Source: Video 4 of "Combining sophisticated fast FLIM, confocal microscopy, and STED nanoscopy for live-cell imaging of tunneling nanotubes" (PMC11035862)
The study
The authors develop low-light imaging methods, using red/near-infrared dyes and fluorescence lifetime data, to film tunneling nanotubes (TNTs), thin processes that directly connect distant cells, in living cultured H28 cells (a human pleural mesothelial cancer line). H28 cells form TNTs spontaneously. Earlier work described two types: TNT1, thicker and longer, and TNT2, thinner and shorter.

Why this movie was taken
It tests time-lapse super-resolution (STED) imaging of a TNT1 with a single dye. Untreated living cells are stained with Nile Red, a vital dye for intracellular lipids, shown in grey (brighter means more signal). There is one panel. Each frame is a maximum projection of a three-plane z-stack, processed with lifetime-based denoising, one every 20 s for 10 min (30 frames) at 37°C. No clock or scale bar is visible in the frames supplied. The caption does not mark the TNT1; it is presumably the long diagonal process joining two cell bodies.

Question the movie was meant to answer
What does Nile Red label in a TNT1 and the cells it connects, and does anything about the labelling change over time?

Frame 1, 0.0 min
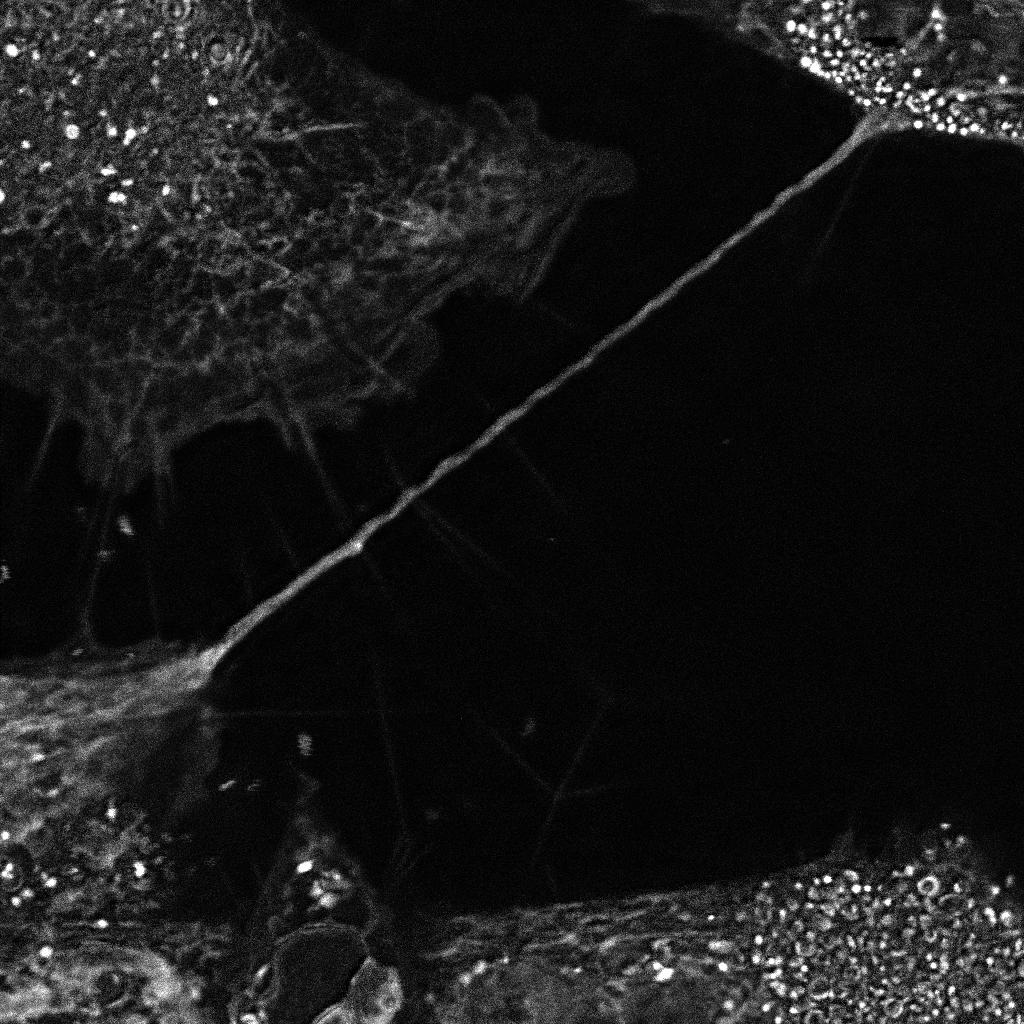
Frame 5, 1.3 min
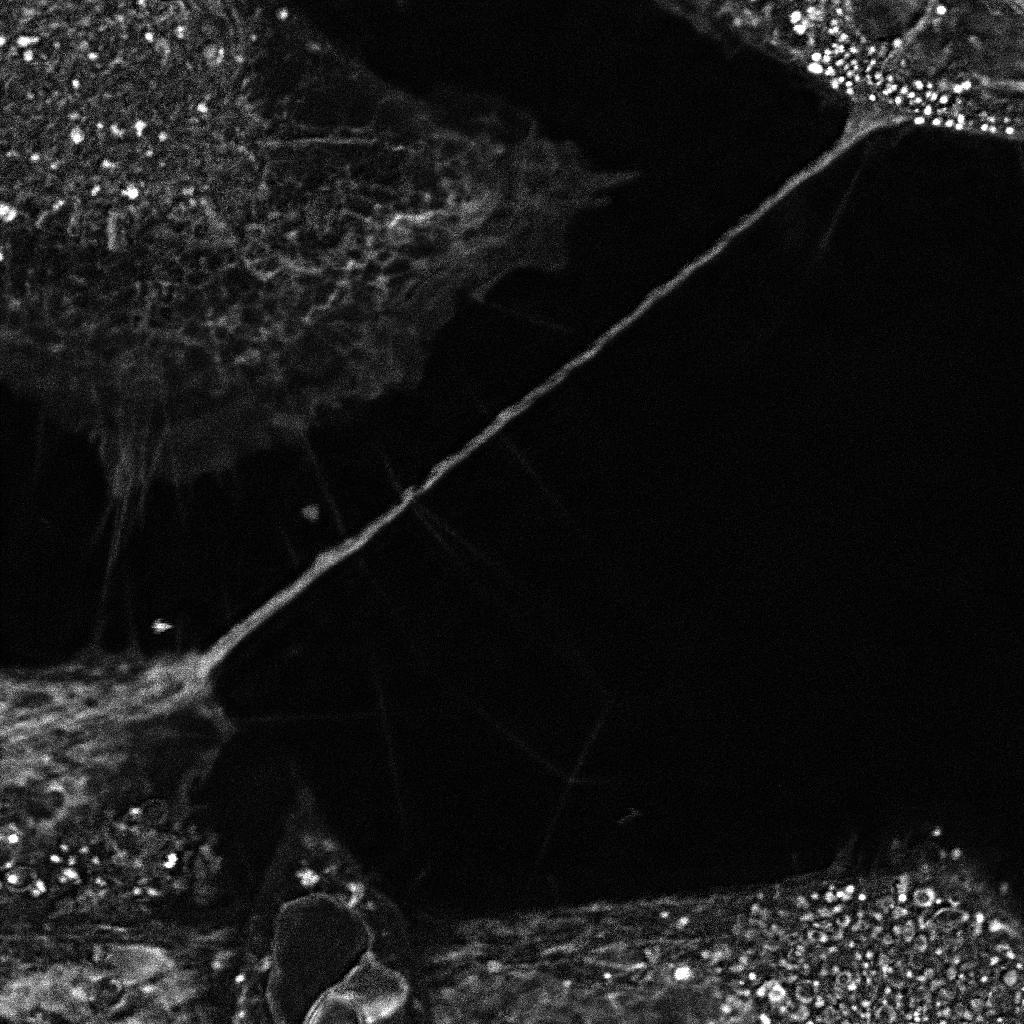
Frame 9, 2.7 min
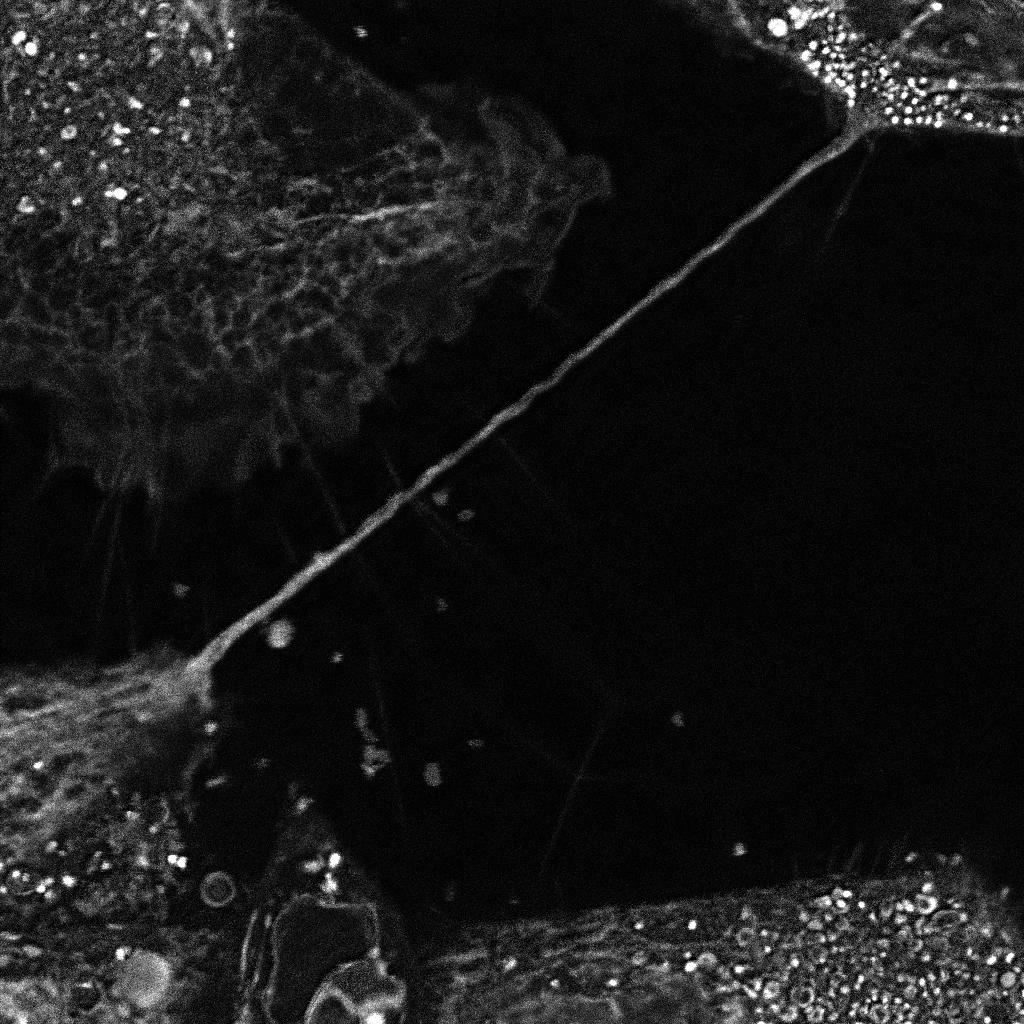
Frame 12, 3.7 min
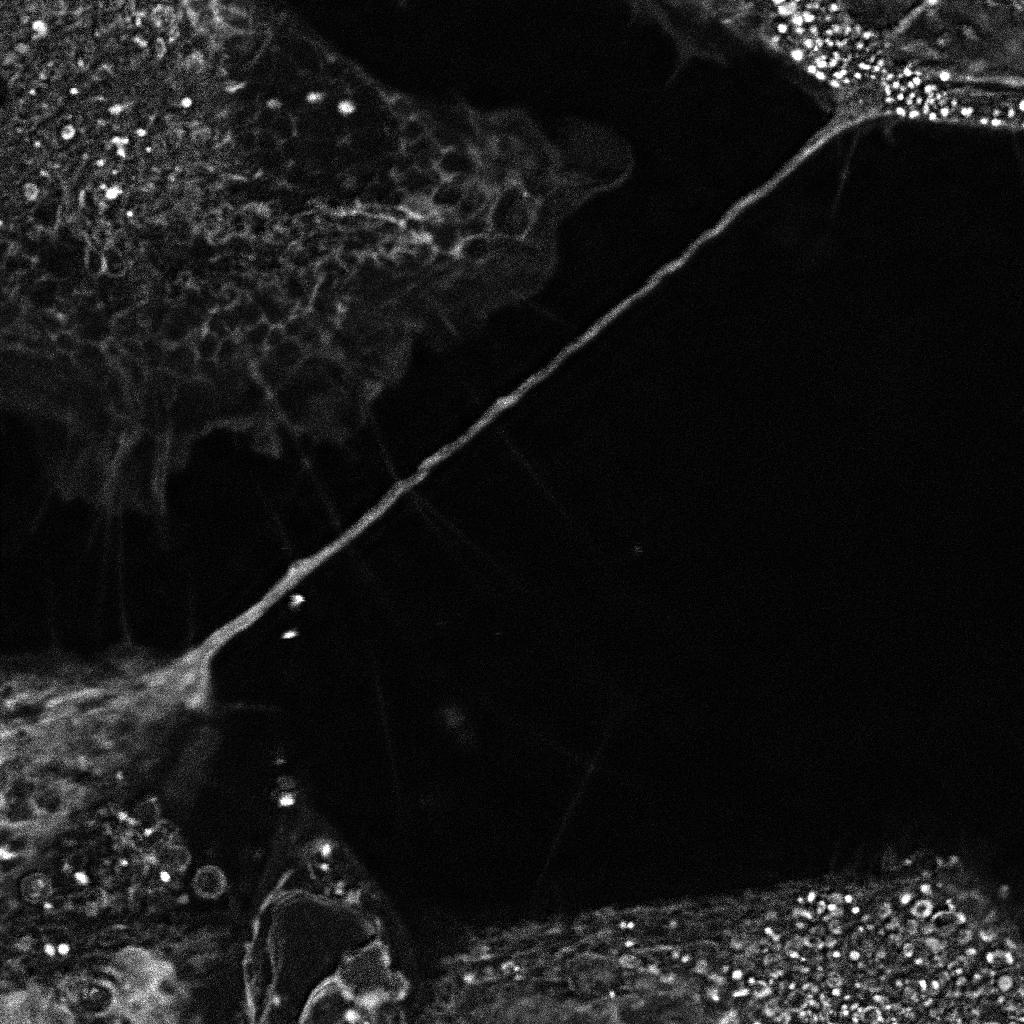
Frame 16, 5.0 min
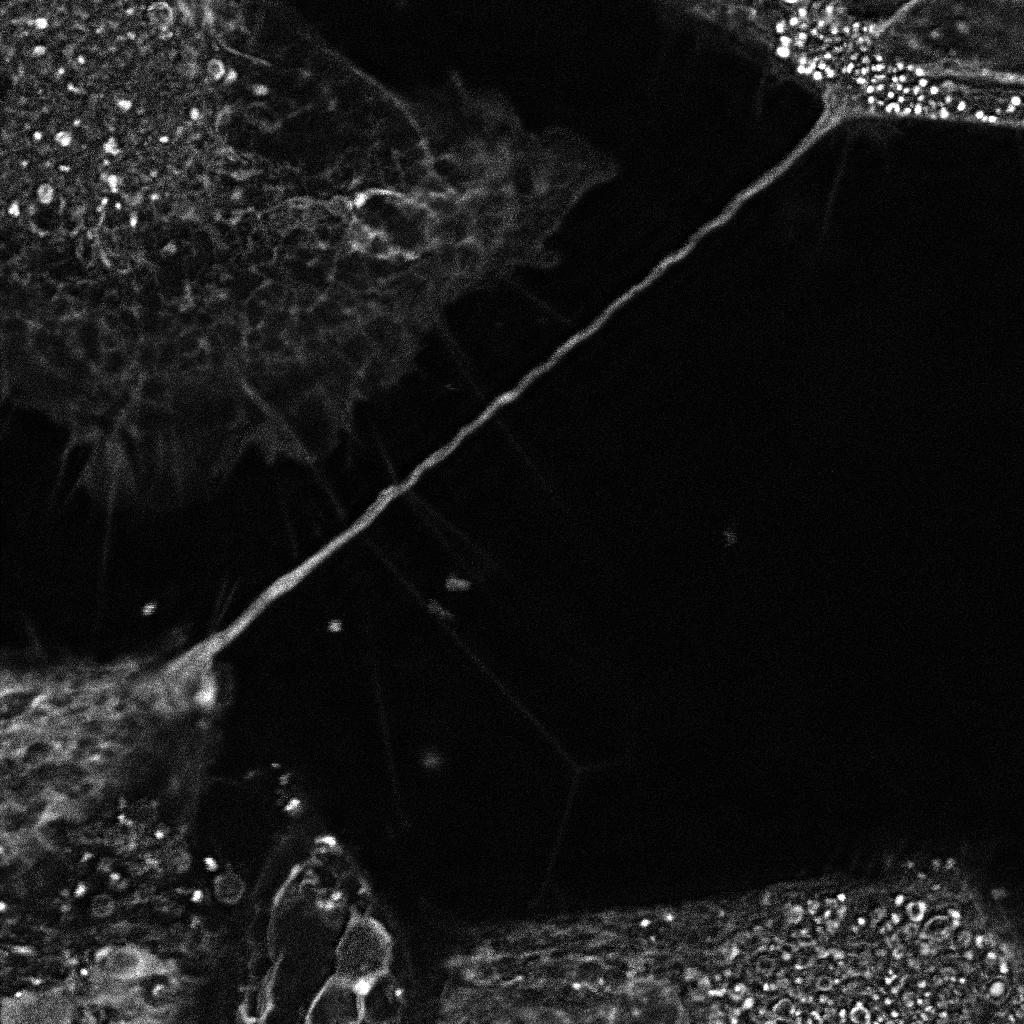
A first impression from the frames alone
Surface features diverge from mid-tube toward both connected cells. Seen: the swelling, its trailing knob, a second bump and a later knob all creep toward the lower cell, while bends and a brighter stretch in the upper half creep toward the upper cell. The middle hardly moves and the tube shortens slightly, so stretching does not explain it. Established: filopodia show rearward actin flow and twisting, and some TNTs contain actin of opposite polarity. Inference: a shaft made of two abutting or overlapping actin systems, each pulled into its own cell, with the still point marking where they meet. That would make the tube a contractile link with a hidden midpoint. A slowly rotating helical core could look the same in projection.

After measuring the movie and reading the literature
Cell bridge's surface markings drift apart toward both cells
In the one cell-to-cell bridge that could be measured, bends and bumps outside the slow middle mostly drift toward whichever cell is nearer, far faster than any change in the bridge's length, for a reason this movie cannot settle.

Three things this claim needs are missing: a second tube, an actin label, and a way to tell sliding from rotation. None can be obtained from these movies. What follows is one bridge in one movie.

A thick tunneling nanotube stained with Nile Red joins two cells for ten minutes. Straightened in every frame, its bends, brightness and width fan out from a broad middle. On the lower side 24 of 27 tracked features move toward the lower cell; on the upper side 24 of 27 move toward the upper cell; between them 13 go each way. Named bumps move at about 0.6-1.9 um/min (scale). The first reader's observation therefore stands.

It is not clean. The shuffle null does not separate the measured gradient, early bend correlations on the lower shaft have the wrong sign, and the fitted still point wanders by hundreds of pixels. The tracks are also not independent. The motion is nevertheless visible by eye.

Passive stretching is too small. The mouths seem to come slightly closer, while cell texture suggests slight separation; the shortening is thus insecure. Both amount to less than 0.6% per minute, against 3-4% divergence. Width is stable mid-tube but falls on one side and rises on the other.

The cause is untested. Two cells each hauling in their part of a mixed bundle would give these directions, and neuronal nanotubes are known to be bundles reaching from both cells. But a single meeting point fits worse than a gradient, filopodial beads move about ten times faster, and contractility is not shown. The main rival, a coil that unwinds, predicts the widening bend spacing seen in the upper half, but not in the middle; travelling side knobs count against rotation alone. Both may occur together.

The source paper describes the accordion look and slow puncta moving toward cell bodies, and Fig 5A circles the lower swelling, read as cargo. The two-way motion of the shaft is not in the passages and figure read. If the swelling rides on the shaft, its speed would not be a cargo speed; that is inference about this tube only.

The nearest paper opened is the neuronal bundle structure; what is left as new is one live case of two-way drift. A HeLa study of twisted double filopodial bridges could not be opened and may come closer. The direct test is bleach marks on labelled actin at several positions along one tube.

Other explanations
1. A helical (accordion) core untwisting or uncoiling, with or without being drawn inward, about 33%. For: accordion shape, bend spacing in the upper half widens for most of the movie, filopodia twist. Against: swelling and side knobs travel axially; new bends appear near x~330; no widening in the middle.
2. Membrane flow or motor-driven cargo moving outward, about 16%. For: the paper reads the spots as puncta, and says H28 TNT1s contain tubulin. Against: the bends of the whole shaft move too. Mid-shaft Nile Red rose from 434 to 601, which is not passive thinning, but dye uptake or focus could cause it.
3. Passive stretching, about 3%: length changes by under 0.6%/min, whichever measure is used, against 3-4%/min divergence. The narrowing at 150-300 px and the outward lower-left texture lean this way but are too small.
4. Drift, tracking or denoising artefact, about 3%: one drift cannot give opposite directions, and the motion is visible by eye. Crossing filopodia and debris do contaminate some intensity and width tracks.

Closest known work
Nearest opened: PMC6341166 (passages): neuronal TNTs are bundles of individual tubes with tips from opposite cells, occasionally braided, opposite actin polarity speculated. Same: a two-cell bundle. Differs: mostly ultrastructure, no two-way shaft motion in the passages read, another cell type.
PMC8960877 (opened, passages): filopodia spin, coil and carry beads rearward. Same: inward motion of a coiled shaft. Differs: one base, faster.
PMC10711657 (opened, passages): retrograde flow in pulled nanotubes held at one end.
PMC13237313 (opened, passages): review; cites closed HeLa nanotubes made by twisting a double filopodial bridge. That study could not be opened (a check was my guess at its id) and may be the true nearest precedent.
PMC11011538 (search listing only): bidirectional mitochondrial transport, cargo not shaft.
Left as new: one live example of a TNT1 whose bends and bumps diverge toward both cells.

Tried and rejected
Frame-shuffle null does not discriminate. Region registration for drift: the filopodia strip was erratic, and cell regions deform; the first attempt crashed. Crossing filopodia were judged by eye only and are not strictly still. Lower-shaft correlation reached its limit, so hand-seeded, direction-primed tracking was used there; this could favour the expected direction, though the motion is visible by eye. Mass balance from brightness is suggestive only. The sharp-junction model was rejected. The paper's 0.53 um/min is below my 0.8 for the swelling; unexplained. My first version said the mouths approach each other and the shaft does not thin; both were too firm. The call budget was too nearly spent to open further figures or run another null.

